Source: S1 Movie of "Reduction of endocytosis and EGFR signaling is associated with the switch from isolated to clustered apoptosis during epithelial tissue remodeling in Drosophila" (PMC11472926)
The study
During metamorphosis, the polyploid larval epidermal cells (LECs) of the pupal abdomen die by apoptosis and are replaced by adult precursor cells, the histoblasts. The authors film this live by confocal microscopy and test what endocytosis and EGFR/ERK signalling do in it.

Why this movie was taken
It shows control LECs, with no knock-down, around cells that die. Green is nls::CFP::Venus, a nuclear marker driven by pnr-GAL4 in most dorsal LECs. Magenta is miniCic::mScarlet, an ERK activity reporter: it is nuclear when ERK activity is low and moves to the cytoplasm when it is high. Left panel: merge; right panel: miniCic alone. Title cards introduce an early-phase part (phase defined as 20-25 h after puparium formation) and a late-phase part (25-40 h). Yellow circles mark apoptotic cells; white circles mark neighbouring cells picked by the authors in the early part. Death is scored by nuclear breakdown. Clock: hours:minutes after puparium formation; frames probably 10 min apart. Scale bar 25 µm.

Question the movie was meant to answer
Does ERK activity change in LECs near a dying LEC, and does this differ between the early and late phases?

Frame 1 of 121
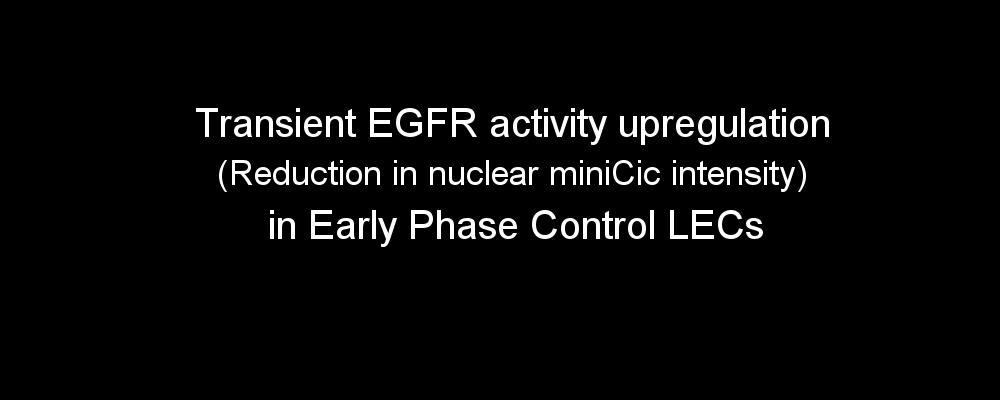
The dorsal abdominal epidermis of the pupa is a single cell sheet that swaps its cells without losing its barrier. Large polyploid larval epidermal cells (LECs) die by apoptosis and are extruded, while small diploid histoblasts divide and spread into the space they leave. Each death therefore has to be timed so that neighbours can close the gap. EGFR, acting through Ras, Raf and MEK, activates ERK, which in other work promotes epithelial survival, partly by restraining the pro-apoptotic gene *hid*; in other epithelia, dying cells can set off ERK pulses in their neighbours.

miniCic reads this pathway within living cells: active ERK drives it out of the nucleus, so a neighbour that receives a signal should lose nuclear miniCic and regain it when ERK activity falls. The nls::CFP::Venus marker shows where each LEC nucleus is and, when it breaks down, which cell has died. That matters because miniCic also leaves a nucleus that is simply disintegrating.

No cells are visible yet. The opening card announces a transient rise in EGFR activity in early-phase control LECs, which is the authors' conclusion, still to be tested. Strictly, miniCic reports ERK, so EGFR as the upstream receptor is an inference here.

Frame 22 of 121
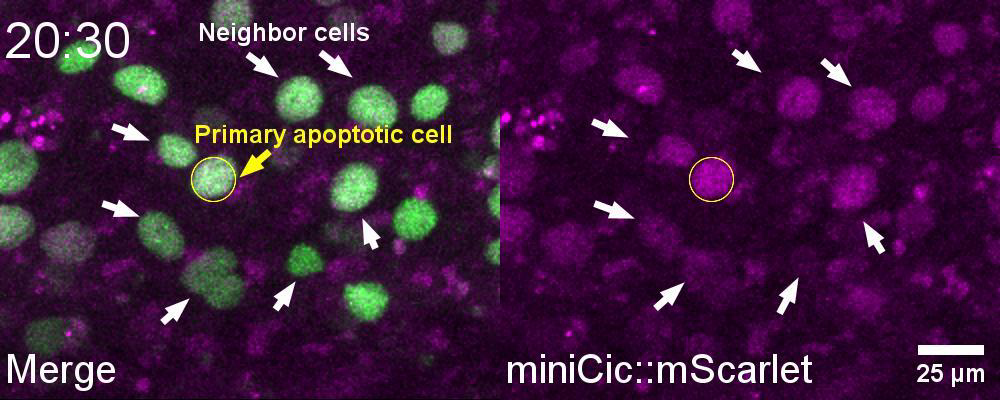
At 20:30, early in the phase, the LEC labelled as the primary apoptotic cell has not yet died. Its nucleus is still round and evenly filled with nls::CFP::Venus, so the label anticipates its fate. Its miniCic is among the most strongly nuclear here, indicating low ERK activity. Low survival signalling could leave it more prone to die, but some neighbours also hold clear nuclear miniCic, so low ERK alone does not single it out.

The ring of neighbours is already uneven before any visible nuclear breakdown. The closest neighbour up and to the left, the two upper cells and the one to the right retain nuclear miniCic, while the lower ones show little or none. Those lower cells may already have higher ERK activity, perhaps from earlier signalling, although focal depth or reporter level could contribute, since their nuclear marker is also dimmer. A response to this death must therefore be judged as each neighbour's change from its own baseline.

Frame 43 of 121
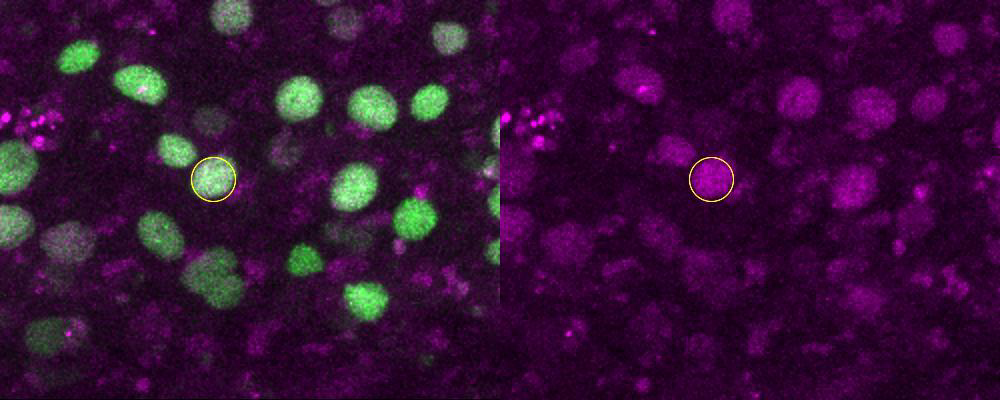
The epidermis shows no visible step toward this death. The circled LEC still has a round, evenly filled nucleus with strong nuclear miniCic, so neither nuclear breakdown nor ERK activation has begun, and its neighbours keep their miniCic levels. No clock is shown, and nuclear positions and even fine signal texture match 20:30, so this is the same time point held without its labels. It cannot show that the cells stayed stable for hours.

At least four labelled neighbours, including the closest one, start with low ERK activity. They are the cells best placed to reveal a response, since an ERK rise should visibly empty their nuclei. In the lower neighbours, where nuclear miniCic is already faint, the same rise would be hard to detect.

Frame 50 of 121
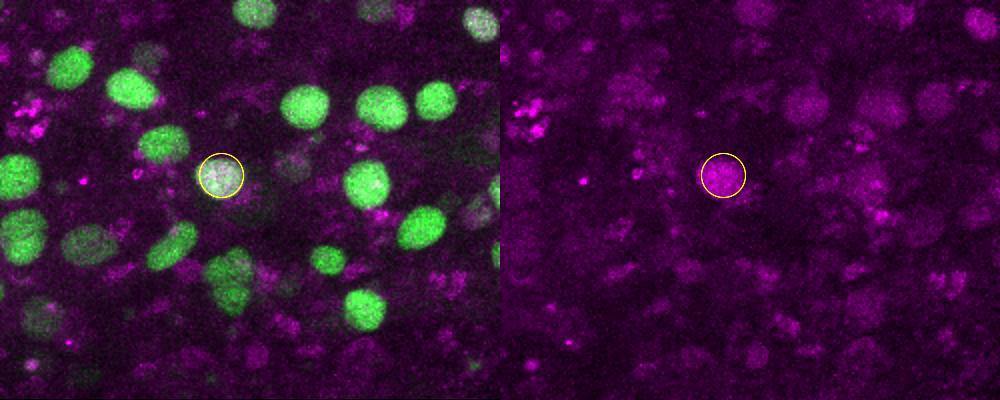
The neighbours are now raising ERK activity while the circled LEC is still intact. The loss of nuclear miniCic does not spread outward from that cell: LECs at the left edge and far upper left fall at about the same time as the closest neighbour, all half-emptied by roughly 21:10-21:25 if frames are 10 min apart. The second upper-left LEC and the two upper cells follow, and the large right-hand cell has only begun to dim. Their nls::CFP::Venus stays strong, so miniCic has left intact nuclei. The circled nucleus briefly looks smaller and denser but has not fragmented, and it keeps strong nuclear miniCic, which argues against bleaching as the main cause.

ERK therefore rises around a cell in which it stays low, before its nucleus visibly leaks. The doomed cell may already be releasing an EGFR ligand, or its contraction may be stretching its neighbours, as in other epithelia; but the sweep from left to right fits equally well with a signal arriving from elsewhere. Without ligand or junction markers, this movie cannot separate these. Whether the change is transient remains to be seen.

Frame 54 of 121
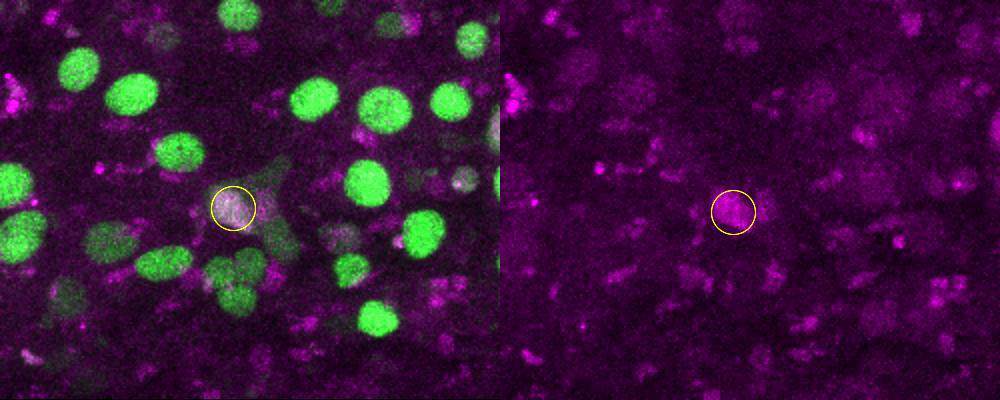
The circled LEC has begun to break down: its nucleus leaks nls::CFP::Venus, clearly from about 21:50-22:00, and by now has lost about a third of it. The escaped marker fills a small, irregular cell body with tapering arms to the right, above and below the nucleus. Caspase activity is probably opening the nuclear barrier, since in other apoptotic cells caspases damage nuclear pores and lamina. The outline suggests a shrinking cell still held between its neighbours, though without a junction marker extrusion cannot be followed. miniCic mostly stays in the nucleus, perhaps bound to chromatin; the little now escaping need not mean ERK activation.

The neighbours' ERK response deepens meanwhile. The two upper cells and the large right-hand cell, which had dimmed only partly, now lose about half of their original nuclear miniCic, while the closest neighbour stays depleted, all with intact nuclei. The first neighbours had half-emptied 20-30 min before the leak, so the ERK rise precedes nuclear breakdown in them and overlaps it on the right. No labelled neighbour has recovered yet, but the far upper-left LEC is starting to refill.

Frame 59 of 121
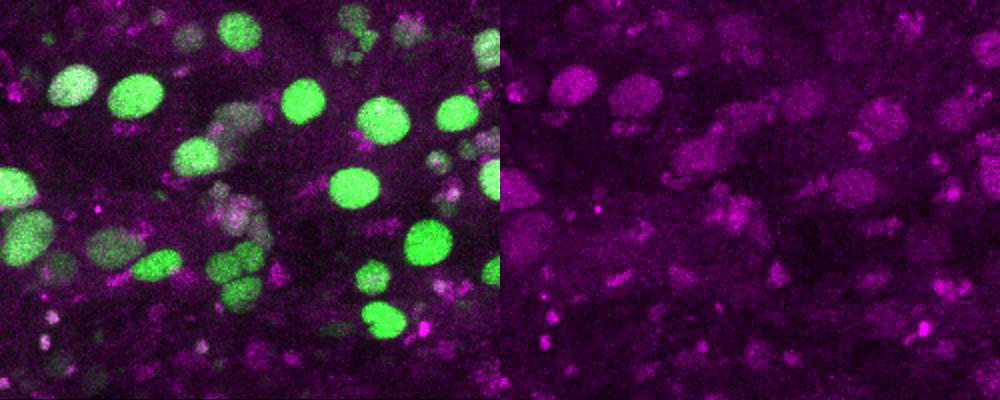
The LEC completes its death while ERK activity falls again in most responding neighbours. Its nucleus loses its last boundary, and both reporters mix through the shrunken cell body, which then breaks into rounded fragments. Some fragments shift up past the closest neighbour within about two frames. Macrophages (hemocytes) clear dying LECs in other work (PMC13615693) and may be carrying this material, but they are unlabelled here.

Nuclear miniCic returns first in the far upper-left cell, which had been among the first to lose it, then at the left edge. By now it is partly back in the second upper-left cell, the two upper cells and the large right-hand cell. The closest neighbour also looks refilled, though adjacent debris could add to its signal. The cells at lower right stay depleted.

This return argues against bleaching and shows a transient ERK pulse, with most responding nuclei staying below half-level for about 1-1.5 hours if frames are 10 min apart. Ligand probably runs out, or feedback inhibitors shut the pathway down. Recovery also occurs in cells far to the left, so the pulse is not confined to the first ring, and rounded bodies carrying both reporters at the right margin suggest a second LEC is dying there.

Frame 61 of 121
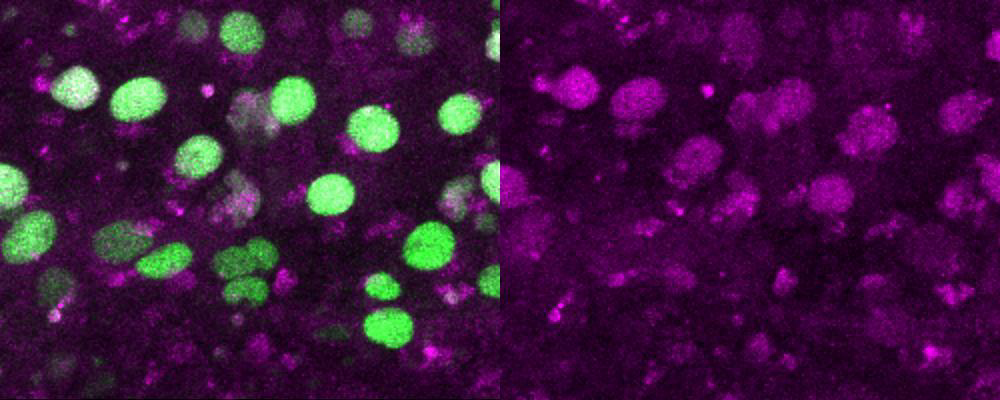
The pulse has ended in the neighbours that answered most clearly. Nuclear miniCic climbs further in the two upper cells, the large right-hand cell and the pair to the upper left, so ERK activity is back at about its low starting level. The closest neighbour's recovery is now firm: the adjacent debris has moved off toward the upper cell, yet its nucleus stays filled. The cells at lower right keep intact but miniCic-poor nuclei.

Meanwhile, the epithelium is probably closing the space left by the dead LEC. The large right-hand cell's nucleus moves about 9 µm, or half its diameter, toward the remains, and the two upper nuclei shift less in the same direction. Cells to the left barely move and the small lower-right one moves slightly away, which argues against whole-tissue drift. These neighbours may be spreading into the gap, though without a junction marker their borders cannot be followed. Corpse fragments remain at the death site, so clearance lags behind the fall in ERK activity.

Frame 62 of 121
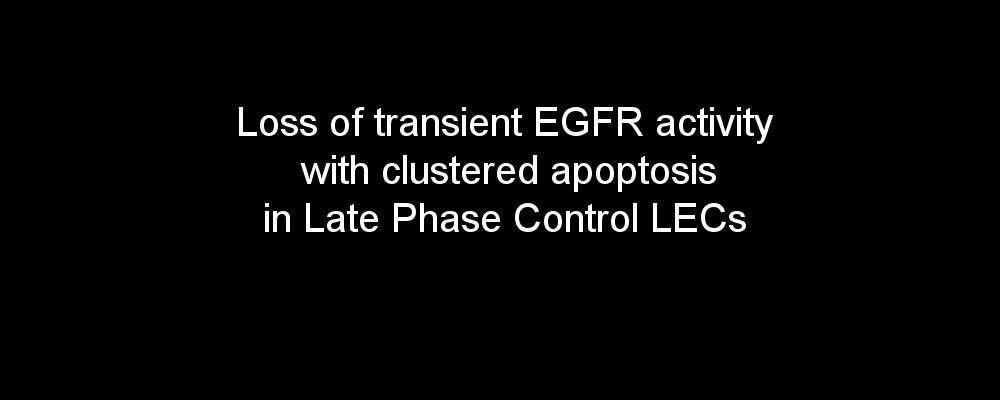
The early sequence ends here, and a title card opens the late phase (25-40 h), so no cells are visible and nothing new can be read from the tissue. In the early part, the responding neighbours passed through an ERK pulse and kept intact nuclei to the last frame. That fits a protective pulse that spaces deaths out so the sheet can close each gap, but one death followed for a few hours cannot prove it.

The card states the authors' conclusion: in late-phase LECs the pulse is lost and deaths cluster. If so, adjacent LECs should break down close together without first emptying miniCic from their nuclei. Steadily nuclear miniCic would mean ERK stays low, whereas persistently empty nuclei would mean it is already high, so a missing pulse alone is ambiguous. Clustering could also come from a shared hormonal cue or from advancing histoblasts, rather than from lost ERK protection.

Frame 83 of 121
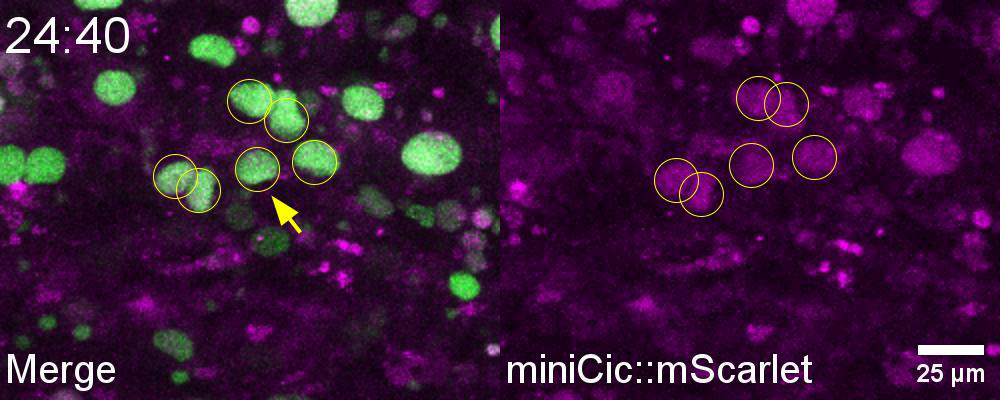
The late-phase part opens on six circled LEC nuclei that are all still alive by the nuclear criterion: each is intact and filled with nls::CFP::Venus, so the circles again anticipate death. The arrowed one sits among the others and is probably the one expected to die first. At 24:40, the tissue is just at the edge of the authors' 25 h boundary.

These nuclei hold moderate nuclear miniCic, with the arrowed one the faintest. As displayed, their level is similar to the starting level of the early neighbours that later emptied, so ERK is probably low to moderate and a comparable ERK rise should be visible. Uncircled LECs vary more: the large upper one is more nuclear, while the pair at the left edge and a small one at lower right are much emptier. Each cell still needs its own baseline.

Two circled pairs have nearly touching nuclei, so these LECs have probably shrunk or been crowded together, or share a cell, which could expose them to a shared trigger. No clustering of deaths has yet been shown.

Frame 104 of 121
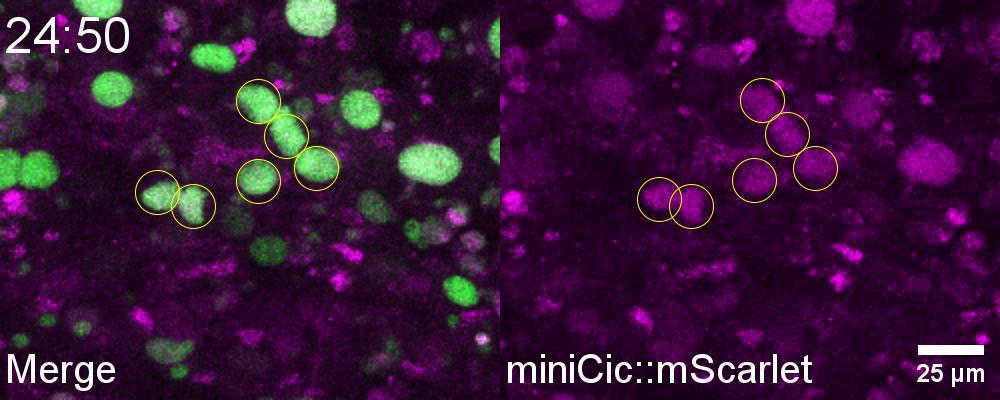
All six circled LECs are still alive by the nuclear criterion, and none shows an ERK response. Each nucleus keeps its nls::CFP::Venus, with no leak into the cytoplasm, and nuclear miniCic stays moderate, without emptying. The clock has advanced only 10 min, so most of this interval was a held image. The early ERK rise took about an hour, so one step cannot yet show that a pulse is missing.

The nuclei are being displaced and deformed. Much of the downward shift is shared with uncircled LECs and is probably tissue or stage drift, but the left-hand pair also moves leftward, and the lower upper-pair nucleus slides away from its partner toward the right-hand circled cell. The inner nucleus of the left-hand pair has become notched, while the arrowed one looks rounder. Local contraction or crowding could be squeezing these cells, though without a junction or myosin marker that is a guess. The notch is not nuclear breakdown.

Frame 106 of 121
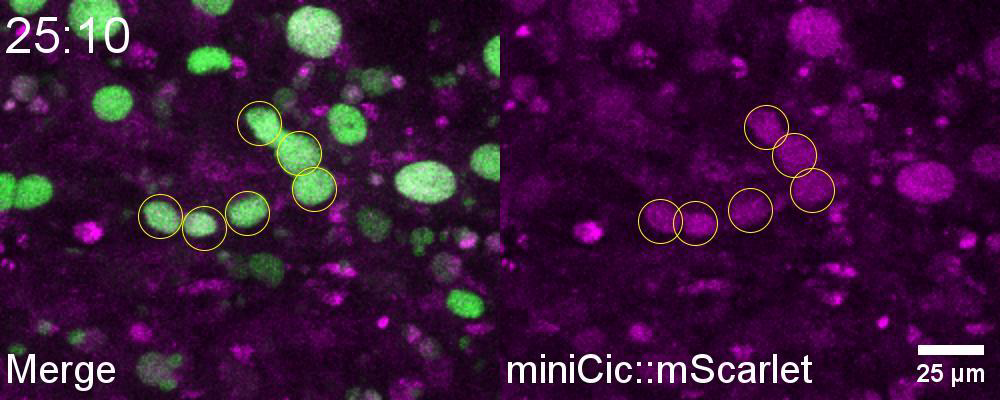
The circled LECs rearrange but none has started to die. All six nuclei keep their nls::CFP::Venus and none leaks. The notched inner nucleus of the left-hand pair and the uppermost nucleus change outline over 20 min, but without a sustained shrinkage or brightening, so tilting or pressure explains this better than condensation.

The central circled nucleus moves toward the left-hand pair, beyond the shared downward drift, while the inner nucleus of that pair approaches it. Shrinking cells could be pulling on each other here, or nuclei could be moving within a common cytoplasm; without a junction or myosin marker either is a guess.

None of the six empties its moderate nuclear miniCic, so ERK does not rise in them. Around them it probably is rising: the LEC just beyond the right-hand circled group has lost about a third of its nuclear miniCic since 24:40, and the one to the left about a quarter, with their nuclear marker largely kept. Half an hour is still shorter than the early rise took.

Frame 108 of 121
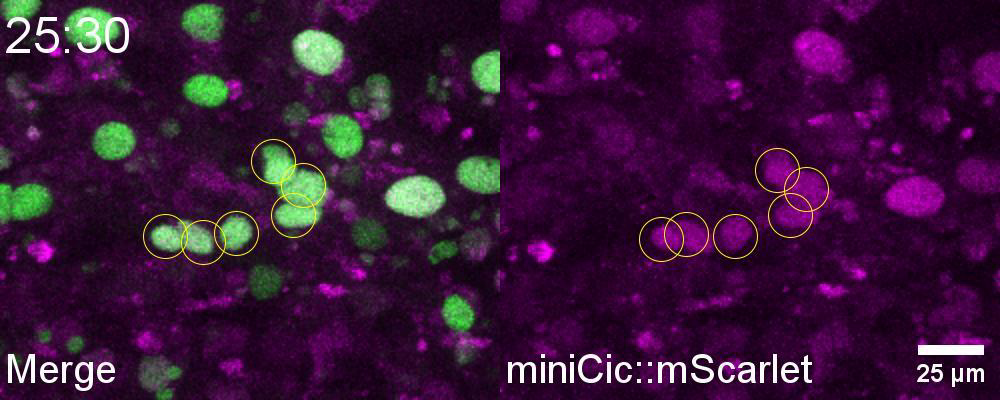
The circled nuclei are drawing together into two tight trios, as expected if several cells are shrinking at once, though neighbours could also be squeezing them. Beyond the shared downward drift, the central nucleus closes on the left-hand pair, whose nuclei now touch. On the other side, the lowest nucleus slides inward and flattens against its partner, while the uppermost becomes indented.

The outer left-hand nucleus is now smaller and brighter, and faint nls::CFP::Venus appears above its contact with the inner one. No marker haze surrounds the trios, so this is more likely an out-of-focus lobe than a leak, and no nucleus has collapsed.

All six nuclei retain miniCic, with no emptying. At 50 minutes since 24:40, that nears the duration of the early rise, so the absence of an ERK rise among them is becoming informative. It contrasts with several uncircled LECs: those just beyond the right-hand trio, to the left and above left continue to lose nuclear miniCic, by about a third to 40% since 24:40.

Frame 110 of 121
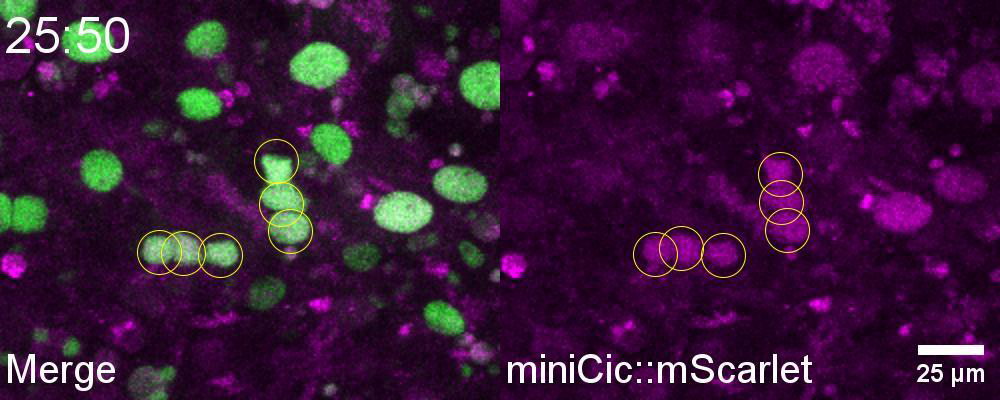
The circled nuclei are being packed and squeezed more tightly, but none has clearly died. The uppermost nucleus pinches at its waist, then becomes compact, bright and angular while keeping its nls::CFP::Venus; early condensation or outside force could do this. Its two neighbours slide into a column beneath it, and the left-hand pair overlaps further, as expected if their cells are shrinking or being pushed together.

All six still hold nuclear miniCic 70 minutes after 24:40, slightly more than at the start, which strengthens the case that no early-type ERK pulse is occurring among them. Outside the cluster the opposite happens. The large upper LEC suddenly loses about a third of its nuclear miniCic, the large right-hand LEC dims slightly, and the LECs to the left, above left and just beyond the right-hand trio have lost about a third to a half since 24:40, all with their nuclear marker largely kept. ERK is probably rising across the surrounding sheet, so late-phase LECs have not generally lost the response.

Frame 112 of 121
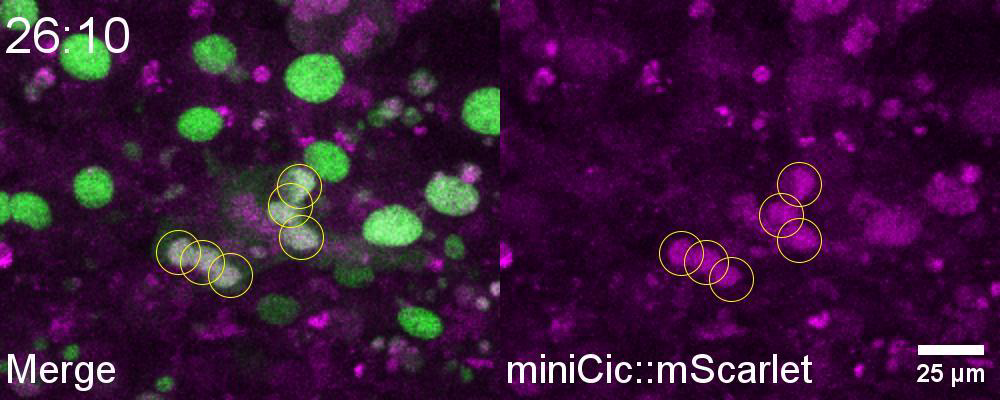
The clustered LECs are now dying almost together. All six circled nuclei lose nls::CFP::Venus, and the marker spreads as a diffuse haze around both trios, faintly at 26:00 and clearly at 26:10, while uncircled LECs keep bright, sharply bounded nuclei. As in the early death, caspases have probably opened the nuclear barrier, and miniCic is retained more strongly than the marker. Leakage within about 20 minutes suggests a shared trigger or rapid spread. Because the haze shows no borders between cells and membranes are unlabelled, nuclei in each trio could even share cytoplasm through fusion, which is a guess. A miniCic-rich, marker-poor patch now shows within it, beside the right-hand trio.

None of the six emptied its miniCic before leakage, 80-90 minutes after 24:40, so no early-type ERK pulse occurred in them. Outside the cluster, nuclear miniCic reaches its lowest levels, about 40-50% of earlier values, in the large upper LEC and in those to the left, above left and just beyond the right-hand trio, while the large right-hand one dims further, all with intact nuclei. ERK is probably high around the dying group. Above the large upper LEC, a second haze with both reporters appears, probably another dying LEC that could drive part of this response.

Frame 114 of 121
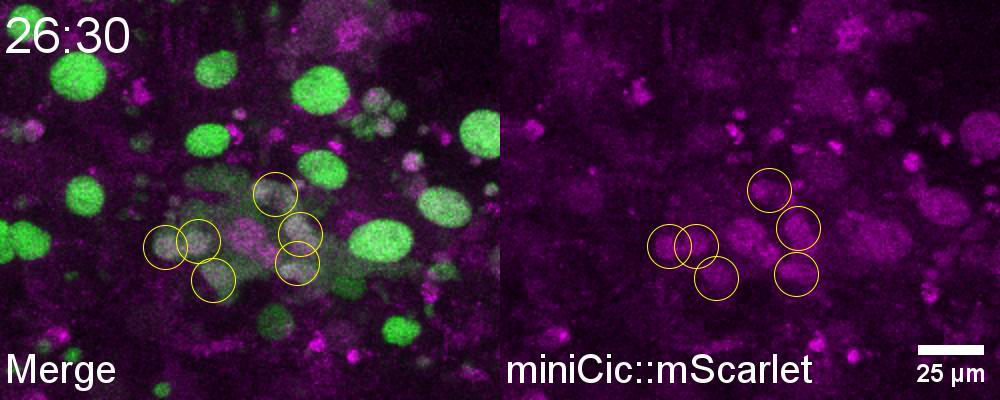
The six nuclei go further into breakdown, the left trio about 10 min ahead of the right. Each circled nucleus fades and loses its edge as nls::CFP::Venus drains into a haze that now runs through both trios, with arms reaching up and left and beneath the large right-hand LEC. miniCic, held back longer, drops in the left trio by 26:20 and then dims in all six. This follows loss of the nuclear barrier, so it should not be read as an ERK rise.

The nuclei also stop packing: the left trio opens from a row into a triangle, and the uppermost nucleus moves away from its column. Nuclei shifting within one continuous haze fit a shared, fused cytoplasm better than six separately shrinking cells. Larval epidermal cells do fuse into syncytia around wounds (PMC479041), but overlapping cells remain possible without a membrane marker. If they are fused, the synchrony could reflect shared caspases rather than six independent decisions.

The miniCic-rich, marker-poor patch between the trios is unidentified, possibly a hemocyte. The upper and right-hand LECs keep intact nuclei with low miniCic, so no recovery is evident there. The second hazy body above the upper LEC persists.

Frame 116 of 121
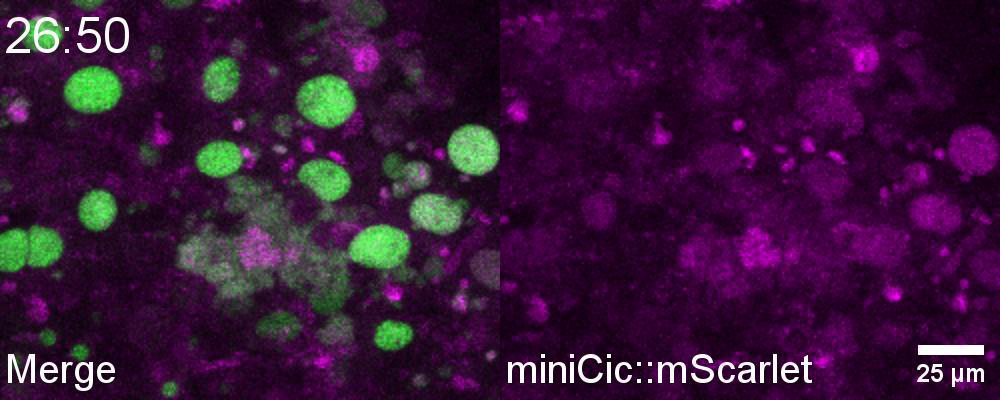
The six-nucleus cluster finishes dying as one body. By 26:40 the last nuclear edges are gone and both reporters have mixed through the haze. Ten minutes later the long left arm has pulled in by about 20 µm, leaving a compact, lobed mass. Caspase-driven actomyosin contraction and blebbing would produce this, though neither is labelled. Six nuclei collapsing within one retracting outline strengthens the case for a shared cytoplasm, so the circles may count nuclei rather than separate cells; a membrane marker is needed to decide. The unidentified miniCic-rich patch stays at the centre, now clumped, and could be a hemocyte engulfing remains. The second dying body above the upper LEC is also breaking up.

Surrounding LECs converge on the site from several sides: nuclei to the left and above left move right by about 5 µm, the two farther-right ones move left by about 3 µm, and those above descend more than those below, so drift alone cannot explain it. The two LECs bordering the mass on the right do not move in. The sheet is probably closing the gap. Those nuclei stay intact. Nuclear miniCic rises slightly in the LEC to the left and in those farther right, with no new emptying, so the ERK rise around the cluster is beginning to subside.

